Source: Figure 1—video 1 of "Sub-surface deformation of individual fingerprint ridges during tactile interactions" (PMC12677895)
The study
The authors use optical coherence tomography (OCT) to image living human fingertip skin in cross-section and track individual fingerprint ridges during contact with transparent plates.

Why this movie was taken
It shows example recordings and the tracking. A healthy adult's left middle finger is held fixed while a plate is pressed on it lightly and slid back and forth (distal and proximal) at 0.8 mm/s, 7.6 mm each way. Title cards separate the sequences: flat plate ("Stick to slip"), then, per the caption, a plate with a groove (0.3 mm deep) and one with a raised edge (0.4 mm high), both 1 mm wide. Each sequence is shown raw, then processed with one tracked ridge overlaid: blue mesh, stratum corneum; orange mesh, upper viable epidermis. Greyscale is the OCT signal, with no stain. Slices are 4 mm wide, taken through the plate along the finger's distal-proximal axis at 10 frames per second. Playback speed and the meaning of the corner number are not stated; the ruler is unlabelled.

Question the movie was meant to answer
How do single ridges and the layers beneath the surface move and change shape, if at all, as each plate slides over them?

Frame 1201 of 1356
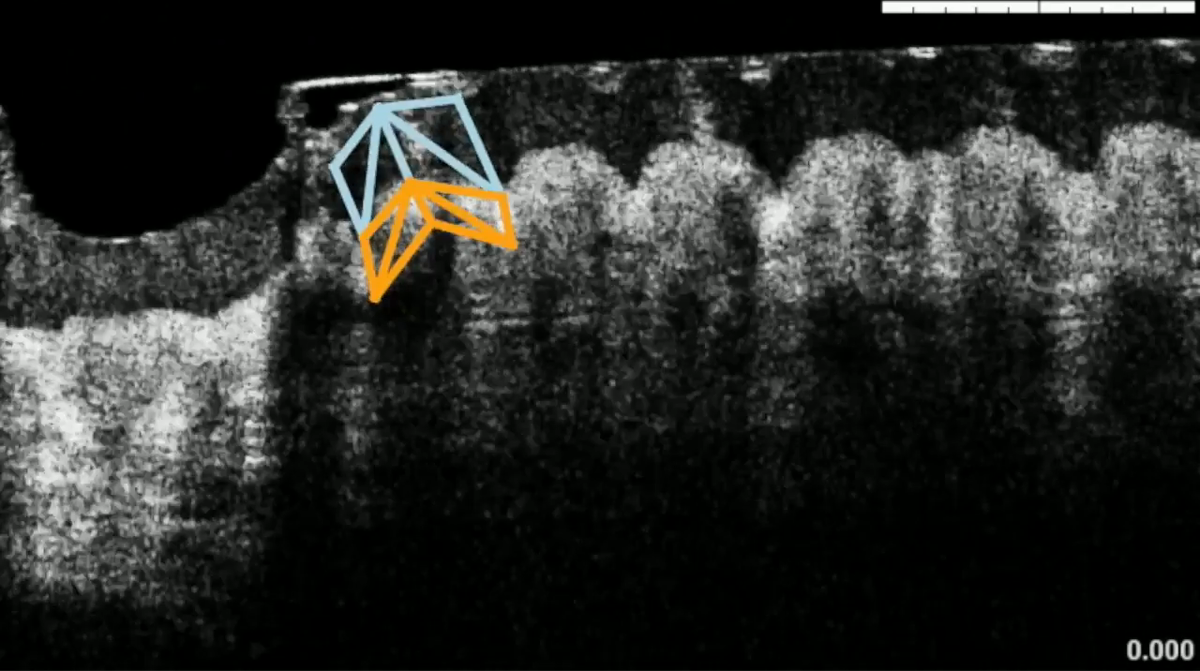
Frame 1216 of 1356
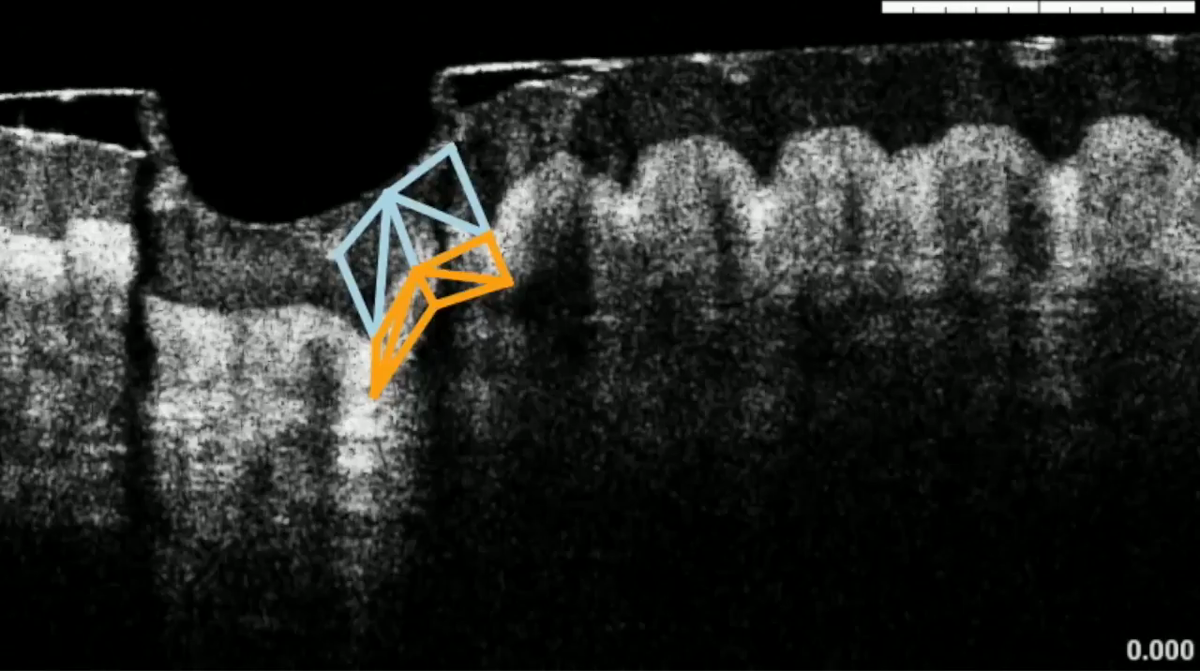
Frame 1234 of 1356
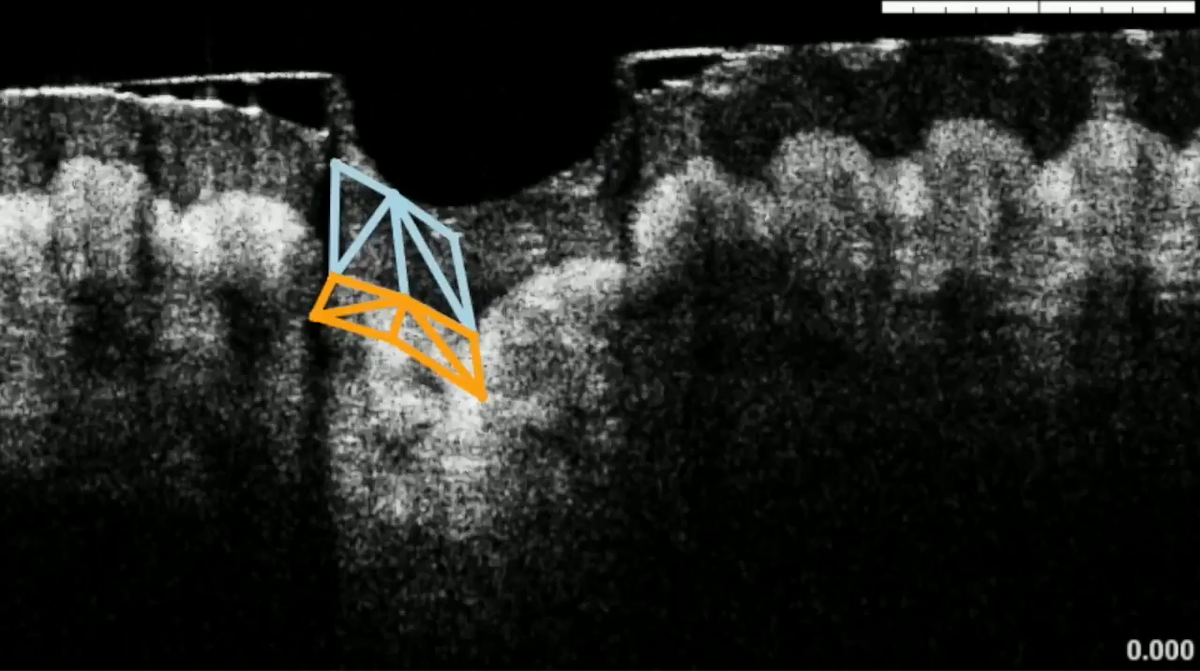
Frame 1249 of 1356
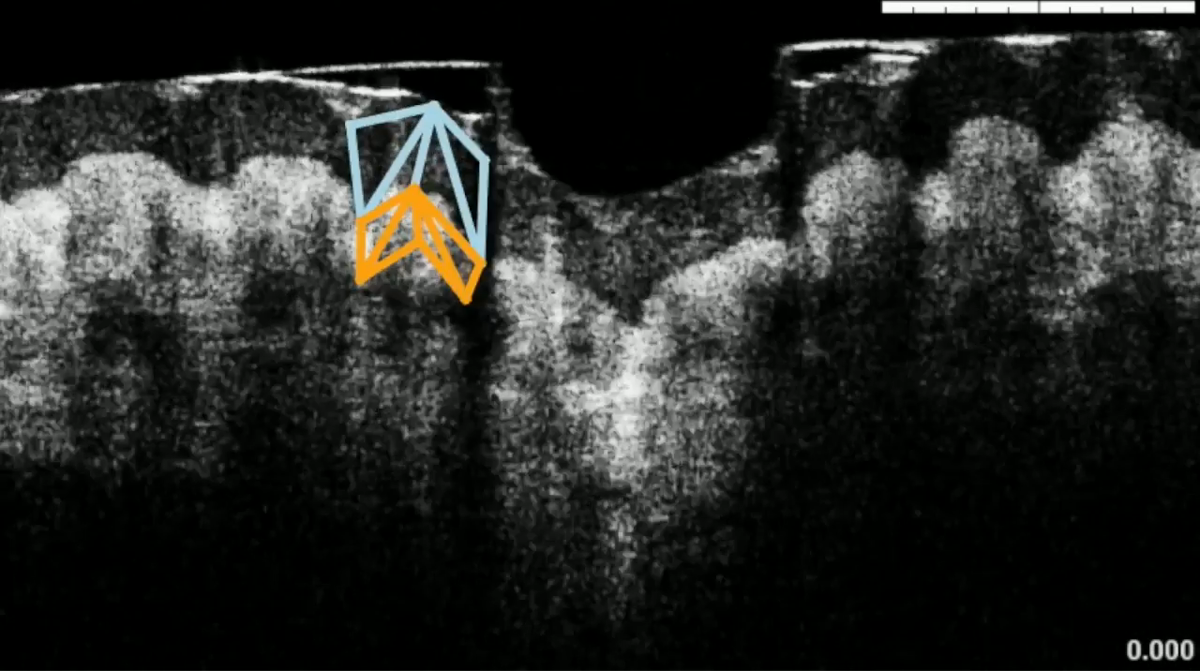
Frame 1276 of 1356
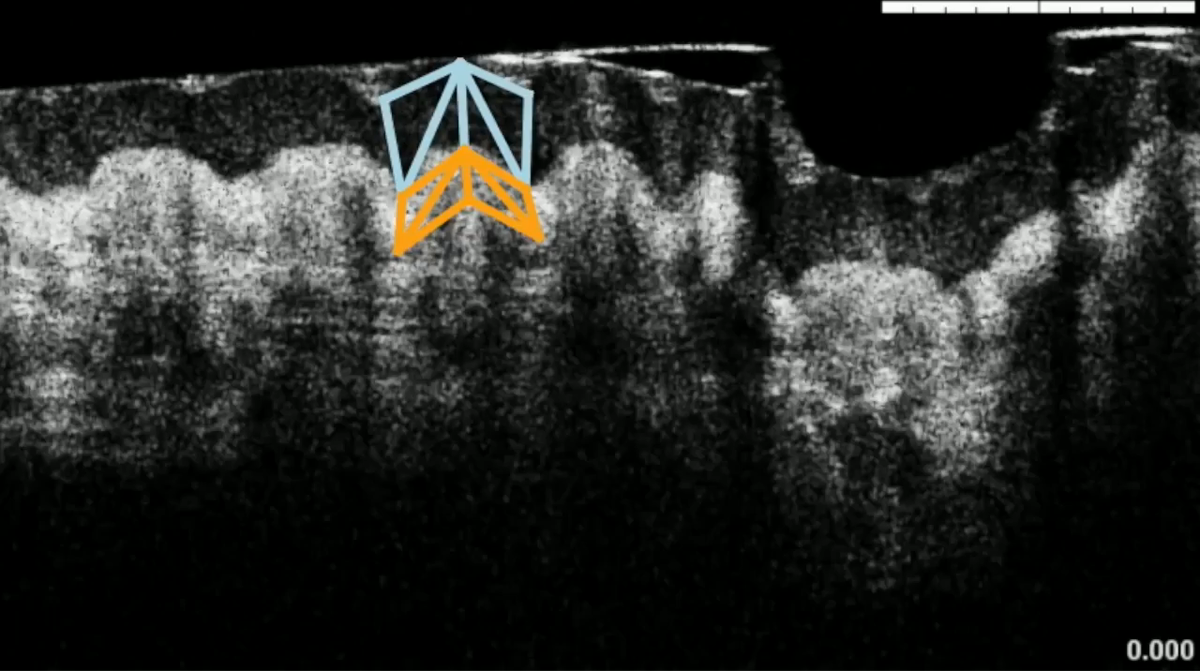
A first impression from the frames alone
The two flanks of one ridge are displaced in sequence, giving opposite slopes on the two sides of the edge. The near flank sinks first while the far furrow stays near the plate (1201). The outer face then slopes about 42° (1216). At the trailing wall the rear flank lifts first and the face slopes about 30° the opposite way (1234). The ridge's sides change lean much less than its face, so the ridge shears vertically rather than rotating as a rigid block. Inference: receptors under opposite flanks of one ridge could receive separately timed, opposite strains, giving spatial detail finer than a ridge. Earlier notes report the reverse order of slopes at the groove, which could mark a bump versus a hollow.

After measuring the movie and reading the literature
A passing bump shears one ridge, side by side
As a small raised bump slides over a fingertip, one side of a fingerprint ridge is pushed down about half a second before the other, so the ridge slopes first one way and then the other; the study that made the movie already plots and discusses this.

What could not be tested comes first: the reversed stroke, refraction-corrected volumes and receptor responses are not available, and there is no second movie.

The first reader saw the two sides of one fingerprint ridge pushed down in turn as a raised bump slid across it, giving opposite slopes. That is there, in the one ridge tracked over the one edge pass; the raw clip is the same recording. I recovered the drawn mesh and measured each flank against the plate line. At frame 1216 the side reached first is 126 px down and the other 46; they are level at 1225; at 1234 they are 51 and 153. Baseline jitter is 1-2 px. The face goes from -43 to +33 degrees. In the one ridge tracked over the groove the order is mirrored (about +13, then -20 degrees).

Across seven fixed one-ridge-wide windows, the skin surface slopes one way then the other in 7 of 7 at the edge, though only 4 of 7 exceed twice the noise; in 6 of 7 at the groove, reversed; and in 0 of 7 on the flat plate. Tracing the deeper epidermal boundary gave 5 of 7 at the edge and failed at the groove (2 of 7).

The delay, about 10.5 frames or 0.37 mm of bump travel, is similar to flank spacing. The ridge seems simply to follow skin draped over a bump two ridges wide (inference).

Two parts of the reading need changing. The ridge does not only shear: on the steepest slopes shear dominates (0.60 against 0.13 at 1216), but at 1204 the gradients are equal and opposite, which is rotation, and much of the recovery is rotation too. And the flanks carry the same shear sign on the slopes, opposite only beneath the centre (+0.12 and -0.12 at 1228).

Optics exaggerate the effect. An approximate correction lowers the 1216 slope to about 34 degrees and 1234 to 20-34, without changing order or sign. I found no refraction correction in the paper.

The source paper reports the central claims: vertical shear, relative flank movement and resolution finer than a ridge. Figure 4A-B plots the opposite slopes and flank-separated strain directions, Figure 4D-E the reverse for the groove, and the supplements every participant. The discussion proposes separate flank innervation and the edge-groove comparison. The neural step is untested in both.

What is left is a brief bodily tilt in one ridge beside an optically distorted wall. I give it little weight. The finding is real, ordinary here, and already published with the movie.

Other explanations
1. Optical artefact at the bump wall. Certainly present: dark bands and a step at the wall, and the authors say sharp corners give optical artefacts. An approximate correction takes about 9 deg off the 1216 slope, from almost nothing to about 13 deg off 1234 and about 12 deg off 1240, and lowers shear. Order and signs survive. As the whole cause: about 4%.
2. Tracking or overlay error. DeepLabCut test error 14.6 px with manual review. Displacements are 130-150 movie px against 1-2 px baseline jitter, and the raw skin follows the mesh; the surface slope test, which masks the overlay, agrees. As the whole cause: about 2%; single vertices in the wall shadow may be wrong.
3. Rigid rotation only. Rejected at the peaks, where dv/dx is 4-5 times du/dy. A fair description of 1201-1207 and a partial one of 1249-1261.
4. Frictional drag tilting the ridge. The tilt reverses under one plate direction and mirrors at the groove; no such slope reversal on the flat plate, 0 of 7. As main cause: about 4%. A reversed stroke, the direct test, was not available.

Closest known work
PMC12677895 (opened; the source): same observation, same edge/groove reversal, same sub-ridge inference, in nine participants at the edge. Differs only in giving phase averages rather than a frame-by-frame flank lag. What is left as new is that lag, which plate speed and flank spacing predict, and the brief tilt below.
PMC9642991 (opened in passages): human FA-1 and SA-1 neurons respond to scanned edges by sequential stimulation of subfields, with a spatial period of roughly one ridge. Neural, no sub-surface imaging.
PMC8169108 (not opened, abstract only): surface deformation and afferent recording during slip.
PMC5722322 (not opened, abstract only): finite-element model of dermal papillae; not imaged.

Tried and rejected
First mesh fit timed out. Backward tracking lost one surface vertex at 1204-1219 and was refitted from a hand start. Epidermal-boundary tracing for other positions: a first loose version (overlapping windows) was replaced by a stricter one, which gave 5 of 7 at the edge, 2 of 7 at the groove with the tracked ridge itself failing, and 0 of 7 on the flat plate; not valid for the groove, where furrows, shadows and early stick drift dominate. Surface slope was then used: 4 of 7 edge windows beyond 2 SD, 6 of 7 groove, 0 of 7 flat. Raw clip as a replicate: rejected, same recording. Stroke reversal: not available in the clips. Refraction correction used hand-read gap and bump heights and ignores lateral bending, so it is a sensitivity test only. Searches for earlier imaging of flank-resolved ridge deformation returned only the source paper.

